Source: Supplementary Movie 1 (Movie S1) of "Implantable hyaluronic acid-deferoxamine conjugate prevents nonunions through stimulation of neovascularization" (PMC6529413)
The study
The authors attach deferoxamine (DFO), an iron-binding drug, to hyaluronic acid (HA) to make an implantable, slow-release form, HA-DFO. They test it on irradiated human endothelial cells in culture and on fractures in irradiated rat jaws.

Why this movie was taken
It is the live-imaging part of the cell culture test, a Matrigel assay used as a stand-in for blood vessel formation. Human umbilical vein endothelial cells (HUVECs) received a single 5 Gy dose of X-rays and were plated on Matrigel at 37 °C, with drug added at the start of incubation. Three panels: top left, 50 µM DFO; top right, 50 µM "nano-LDFO"; bottom, 100 µM "nano-LDFO". The paper does not explain that label; by the doses it should be HA-DFO. No untreated or unirradiated panel is shown. No fluorescent marker is described; the purple colour is not explained. The paper gives 100x magnification for the assay; no scale bar is visible. The printed clock runs from 00:00:00 to about 03:59:04, apparently h:min:s.

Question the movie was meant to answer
How do irradiated endothelial cells arrange themselves over about 4 h, and does this differ with the form and dose of the drug?

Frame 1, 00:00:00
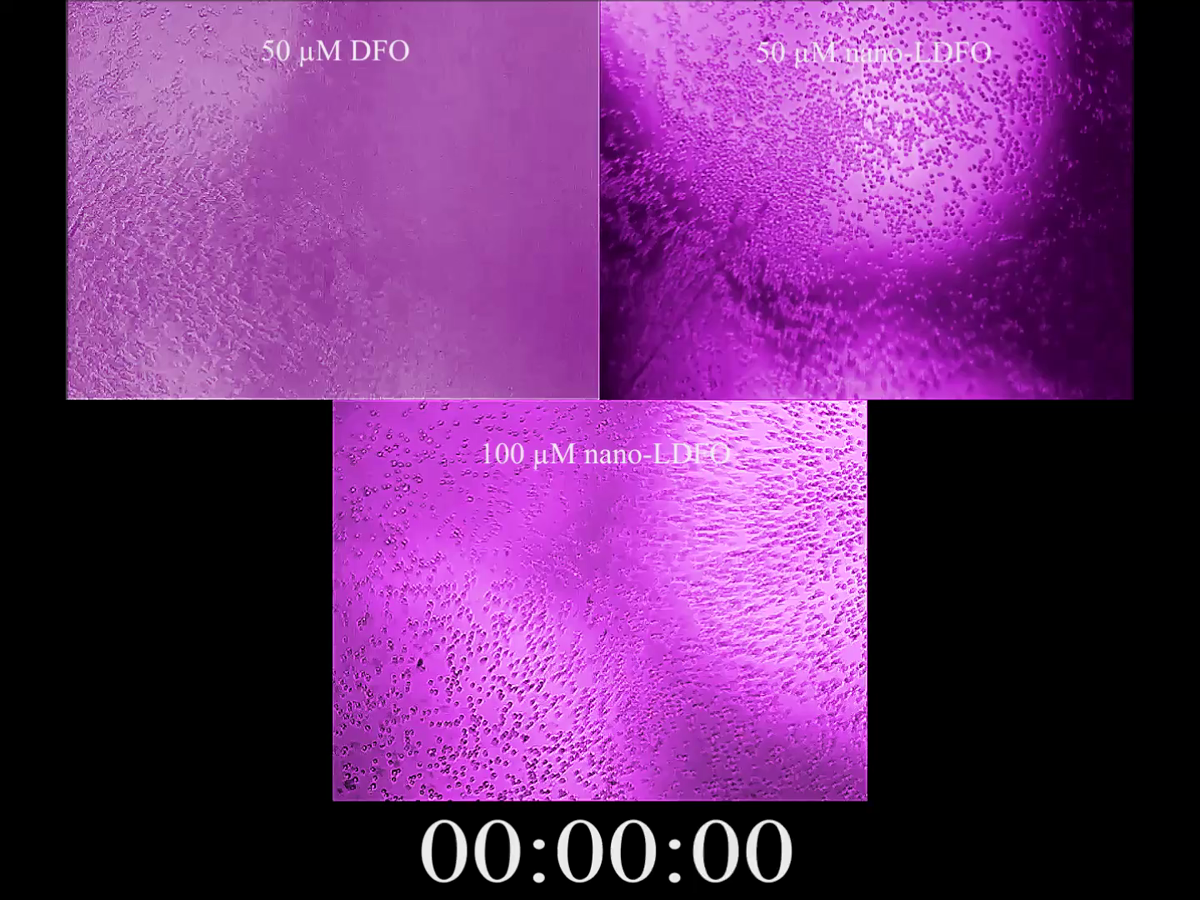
These irradiated endothelial cells are still at the starting point of network assembly: single and mostly rounded where they are sharply resolved, with no cords joining them in any panel. Matrigel is a basement-membrane gel rich in laminin and collagen IV. In other HUVEC work, cells grip it through integrins, spread, pull on the gel with actomyosin, and move toward one another along the strained matrix, forming cords around cell-free gaps within hours. It models the assembly step of vessel formation, not perfused vessels.

A 5 Gy dose breaks DNA and raises oxidative stress, and is known to impair endothelial function. DFO binds iron, which should limit iron-driven radical chemistry and inhibit the prolyl hydroxylases that mark HIF-1α for destruction, favouring VEGF production. The test is whether assembly differs with free DFO or the presumed HA-bound form at two doses. Without untreated or unirradiated wells, the movie cannot show rescue by itself.

The cells are unevenly settled, crowded in some areas and sparse in others, which matters because cords need neighbours within reach. Much of the DFO field shows few resolvable cells, perhaps from poor focus or an uneven gel, and the streaked cells elsewhere may likewise be optically distorted, so I would not call them elongated yet.

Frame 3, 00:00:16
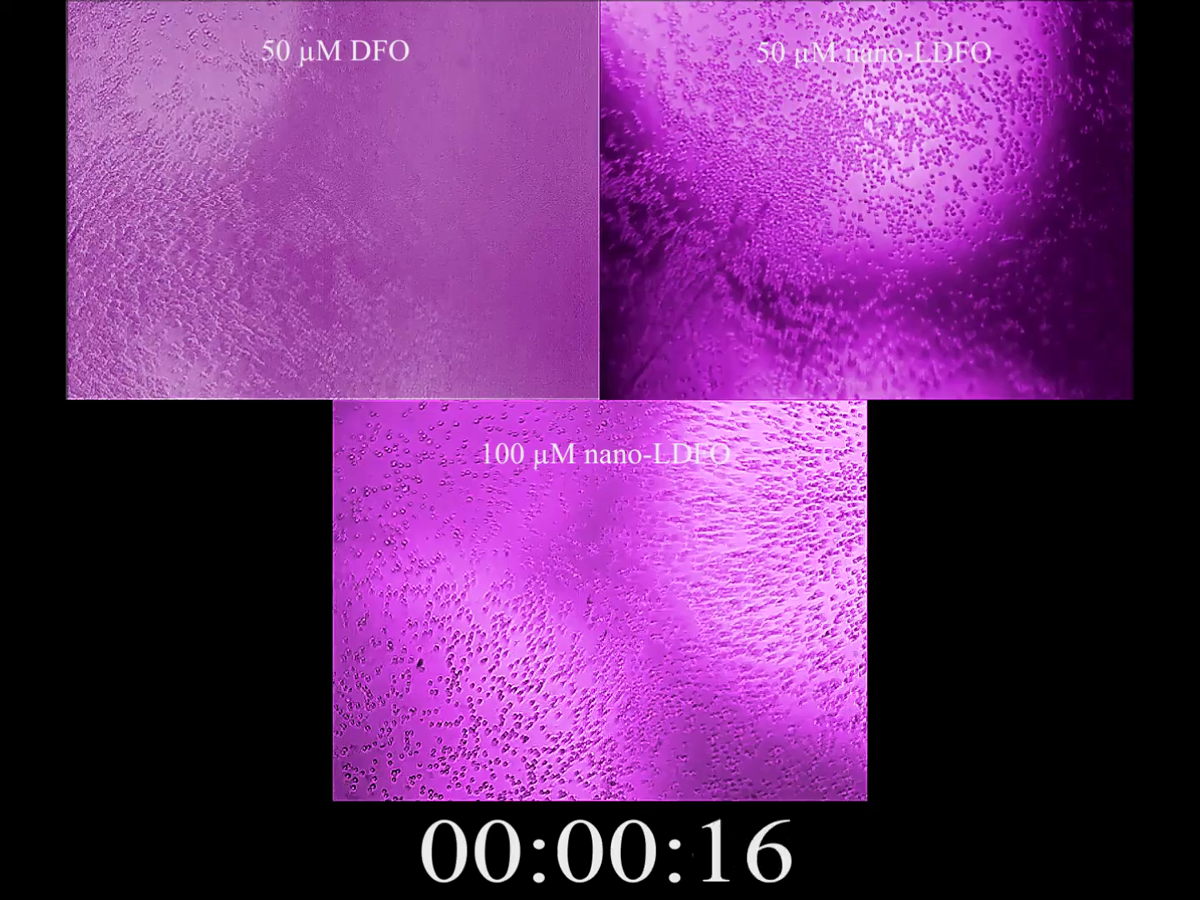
The irradiated endothelial cells have not visibly rearranged: in all three panels they remain separate, keep the same neighbours, and form no cords. That fits the 16 seconds elapsed. Endothelial cells typically crawl only tens of micrometres per hour, so any displacement here would be well under one cell diameter. Integrin binding to the gel may be under way, but it would not show at this magnification. HIF-1α build-up and the VEGF transcription that follows take far longer, so no drug effect should be read into differences between panels; they reflect how the cells settled and how each well is imaged.

Fine, cell-sized texture now reaches further across the DFO field, too fast for cells to have moved in. It probably reflects image sharpness, so that area should not be assumed empty. The streaked cells in the 100 µM panel keep their directions, which does not settle whether they are truly elongated.

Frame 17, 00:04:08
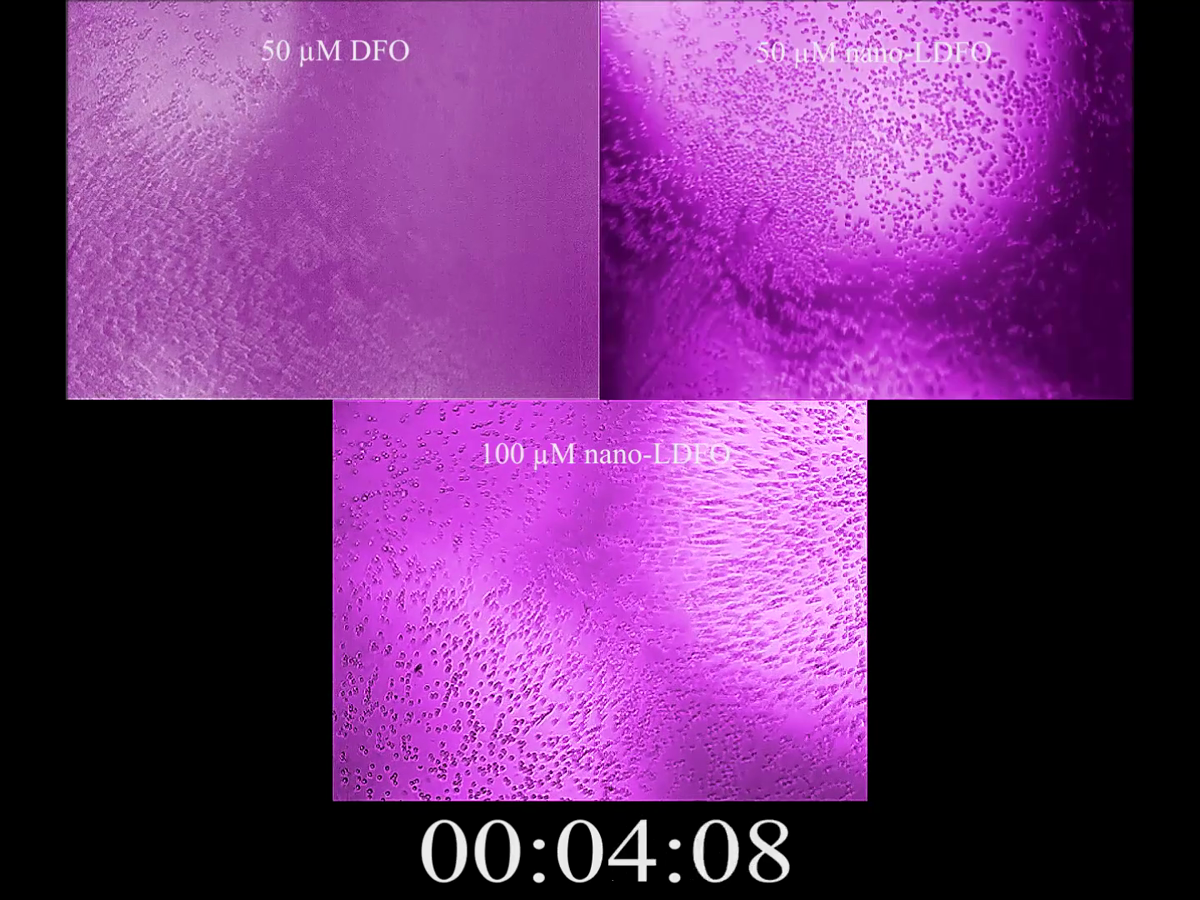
The irradiated endothelial cells are still separate after four minutes, with no cords, clusters or cell-free gaps opening in any panel. In the 50 µM nano-LDFO well, where single cells are sharpest, they stay rounded and keep nearly the same neighbours. That fits a stage when cells are probably still forming integrin contacts with the gel and have not yet built the actomyosin tension that would pull it and draw them together. Four minutes is also too short for a HIF-1α-driven change in VEGF to alter how they assemble.

At 100 µM, the streaks look somewhat longer in places, but whole groups of neighbouring cells share a direction and lengthen together. Independently spreading cells would more likely extend in varied directions, so this favours optical distortion, perhaps from a slightly shifting gel or liquid surface, over true elongation. The brightening at 50 µM nano-LDFO is illumination, not a cell response.

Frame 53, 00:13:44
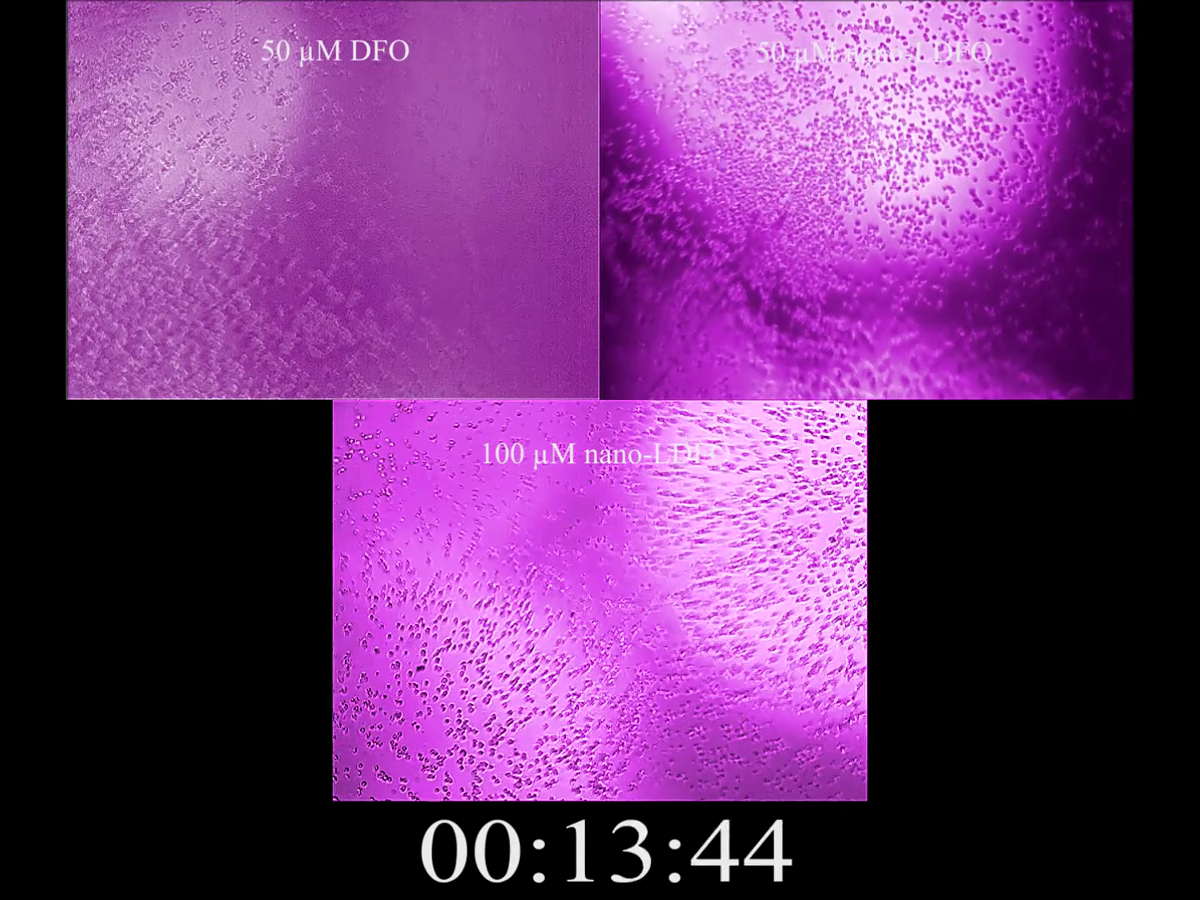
The irradiated endothelial cells remain in the pre-network stage after nearly 14 minutes: no panel shows a cord or an enclosed cell-free gap. At 50 µM nano-LDFO, the cells look larger and some sit in pairs or small groups, and one short column of about five cells draws into a compact row. This may be the earliest neighbour contact, but a focus change would also enlarge cells and blur them together, and most outlines stay rounded, without clear protrusions.

In the DFO well, the whole view jumps by about nine cell diameters in the 40 seconds between 07:20 and 08:00, while the cells keep their arrangement. Crawling cannot do this, so the gel or the field of view moved. The single cells now well resolved there mostly belong to a sparser part of the culture that this jump brought into view, so they are neither newly attached nor gathered by movement.

At 100 µM, many streaked cells now look shorter and thicker as whole groups, strengthening the case for optical distortion over true elongation. Any traction on the matrix is therefore still too weak to rearrange cells broadly, and the panels do not yet support a drug difference.

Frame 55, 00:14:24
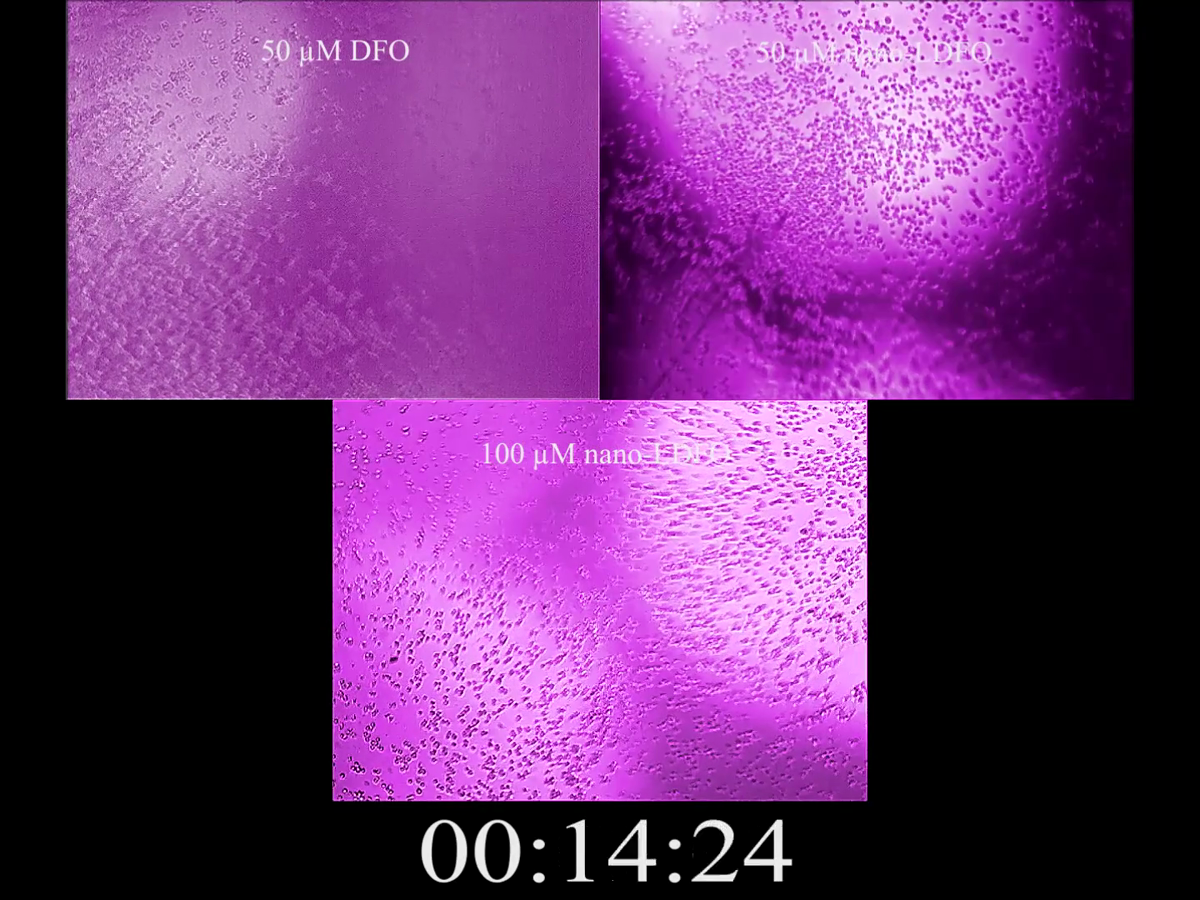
The irradiated endothelial cells do not visibly reorganise over these 40 seconds. At 50 µM nano-LDFO, individual cells, the small groups and even a curved row bordering a sparse patch keep nearly the same positions. Such rows and gaps therefore reflect how the cells settled, or slower earlier movement, rather than contraction happening now. The cells are probably still strengthening integrin adhesions, with too little net traction on the gel to draw neighbours together at a visible rate.

At 100 µM, the cells and the zones of streaking shift together, and many cells look smaller or thinner. Forty seconds of crawling could not displace so many cells in concert, so the gel, liquid or field of view probably moved. The streaks still share directions locally, which fits optical distortion better than independent spreading. No cord forms in any panel, and nothing here separates the treatments.

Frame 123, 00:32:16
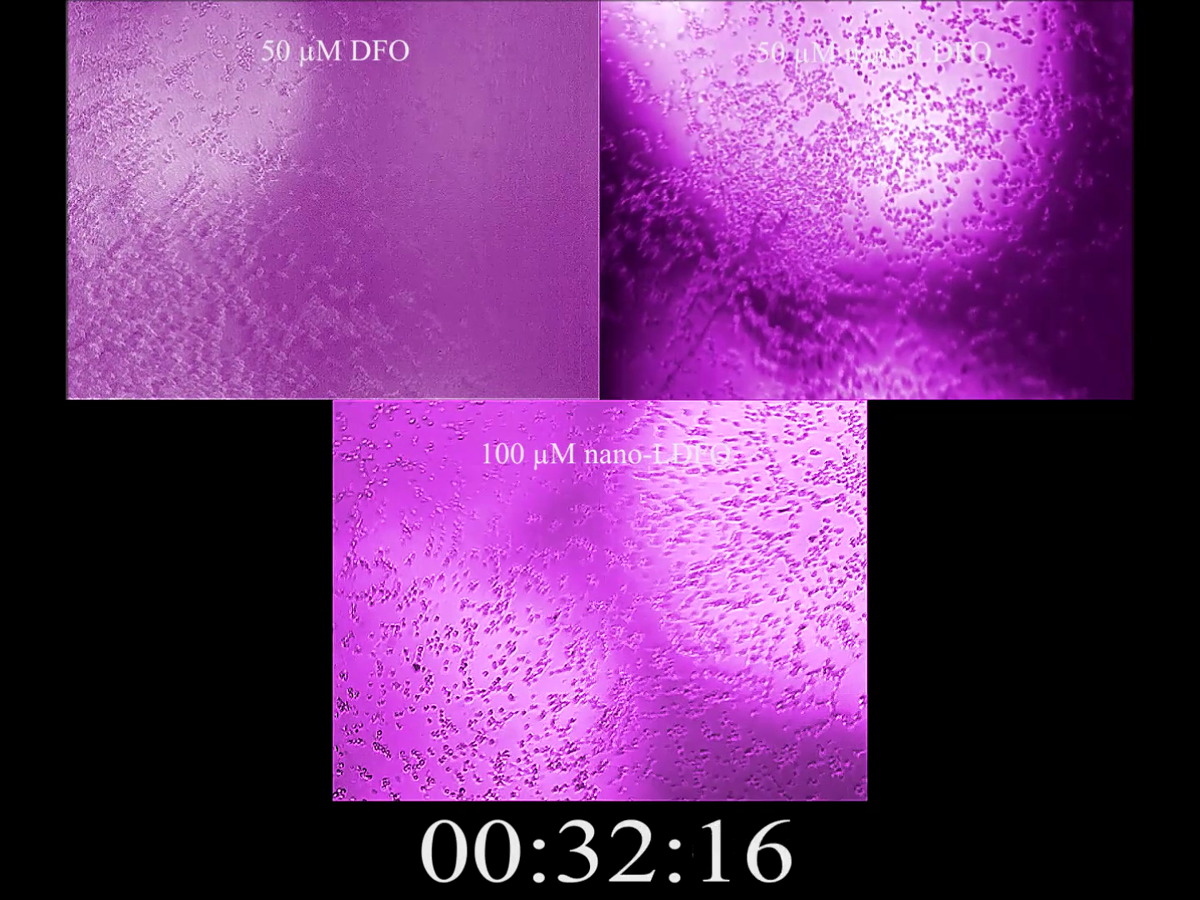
The irradiated endothelial cells now begin to gather locally, the first convincing rearrangement in the movie. At 100 µM, evenly spaced cells gradually draw into pairs, small clumps and short, broken rows, leaving wider, irregular clear patches between them. Similar clumping appears at 50 µM nano-LDFO and, less clearly, in the resolvable part of the DFO well. The illumination zones stay nearly in place while spacing between neighbours changes, so drift of the whole field cannot explain it.

Moves of about a cell diameter in 18 minutes suit short-range crawling and traction. Cells have probably gripped the gel firmly enough for actomyosin to strain it and guide close neighbours together, where VE-cadherin could hold them. The groups are not yet joined into cords, and the shared streak directions at 100 µM still look optical.

Because all three wells start to cluster, and VEGF made through HIF-1α would probably come later, this looks like the cells' basic response to Matrigel rather than a drug difference.

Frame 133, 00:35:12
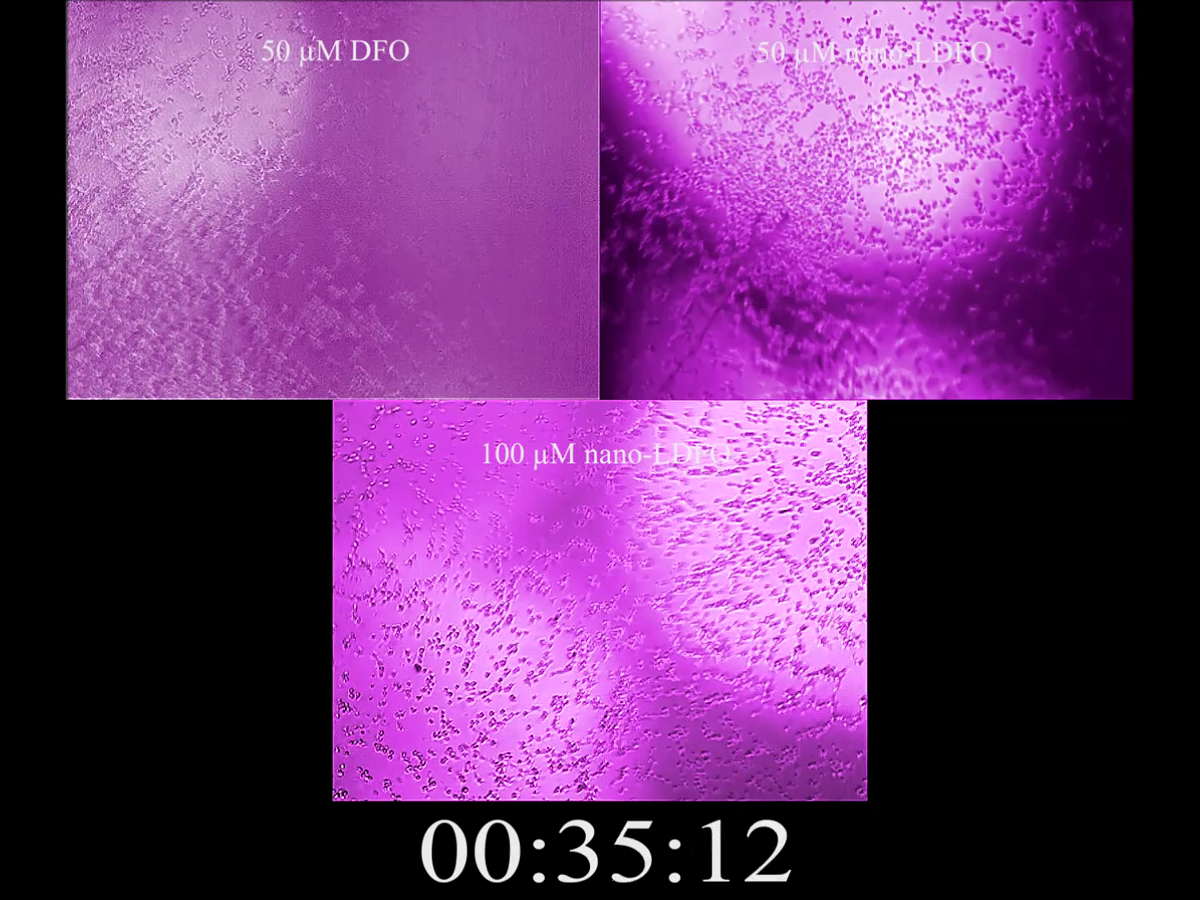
The irradiated endothelial cells hold the early clusters they had formed, without visibly extending them over these three minutes. At 100 µM, the pairs, clumps and short broken rows keep nearly the same members and the clear patches between them stay open. At 50 µM nano-LDFO, the crowded zone and the sparser groups beside it also keep their layout. No row lengthens into a cord in any panel.

At typical endothelial crawling speeds, cells would cover only a few micrometres in this time, so the pause does not mean that assembly has stalled. Traction on the gel is probably continuing, with adhesion between touching cells strengthening, but neither is resolved here. The clusters' persistence fits stable contacts without proving them, since even loosely touching cells might stay put this long. The DFO field is too poorly resolved to compare, so there is still no evidence of a difference by drug form or dose.

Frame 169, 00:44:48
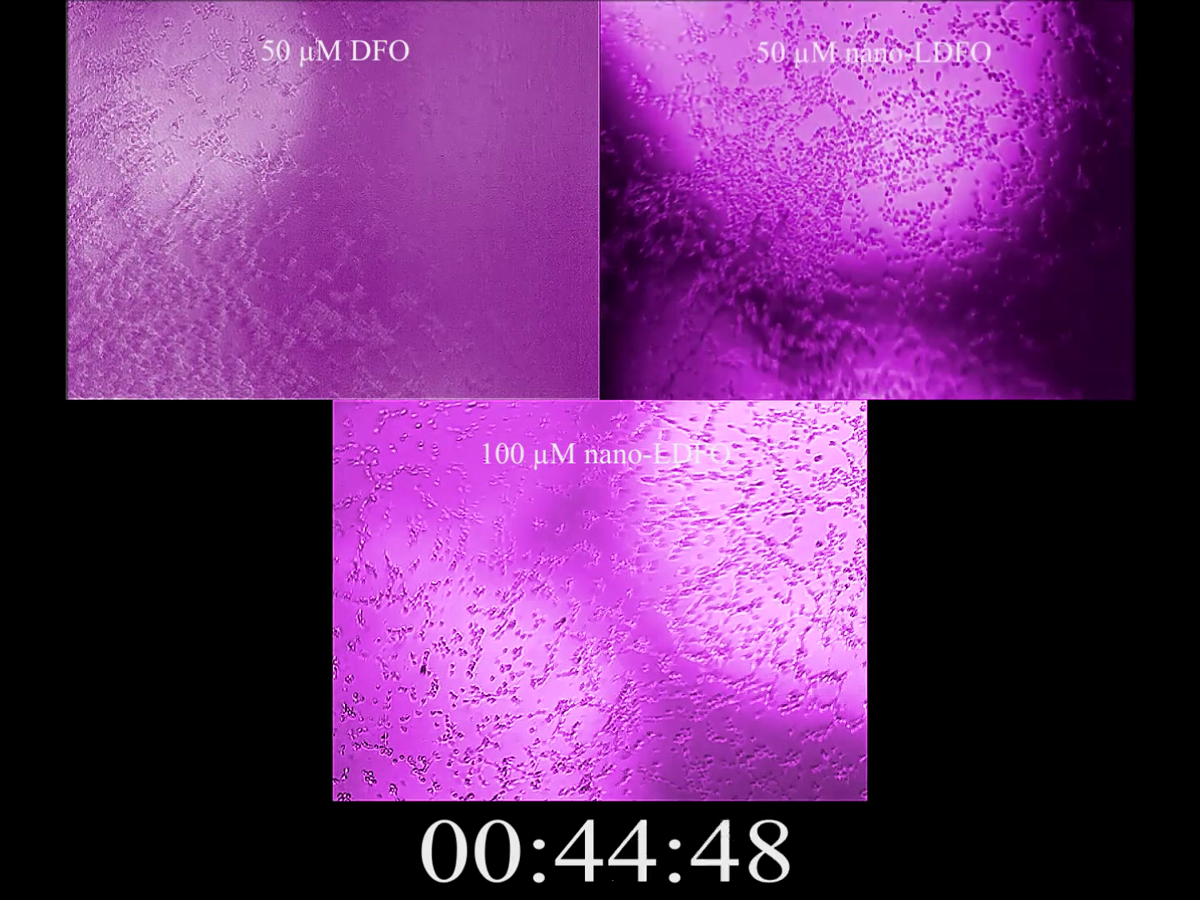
The irradiated endothelial cells have moved from clumping to linking end to end, so assembly had not stalled during the earlier quiet minutes. At 100 µM, pairs and clumps gradually join into short, crooked and sometimes branching rows, clearest where cells are sharply resolved, while the clear patches between them widen. At 50 µM nano-LDFO, cells beside the crowded zone line up into beaded chains around small gaps. In the readable corner of the DFO well, cells likewise string a beaded row between two star-shaped clumps beside clear patches. These are cord precursors: most chains still end blindly, and few gaps are fully enclosed.

Linear joining is what traction on the gel would favour, since matrix strained between two clusters can guide cells along that line. The frames do not show the strain itself, and chance contact between crawling cells could contribute. The densest zone at 50 µM nano-LDFO stays packed with few gaps, so local cell density probably shapes the pattern. Most of the DFO field is too poor in contrast to read, but its legible part has reached the same stage as the other wells.

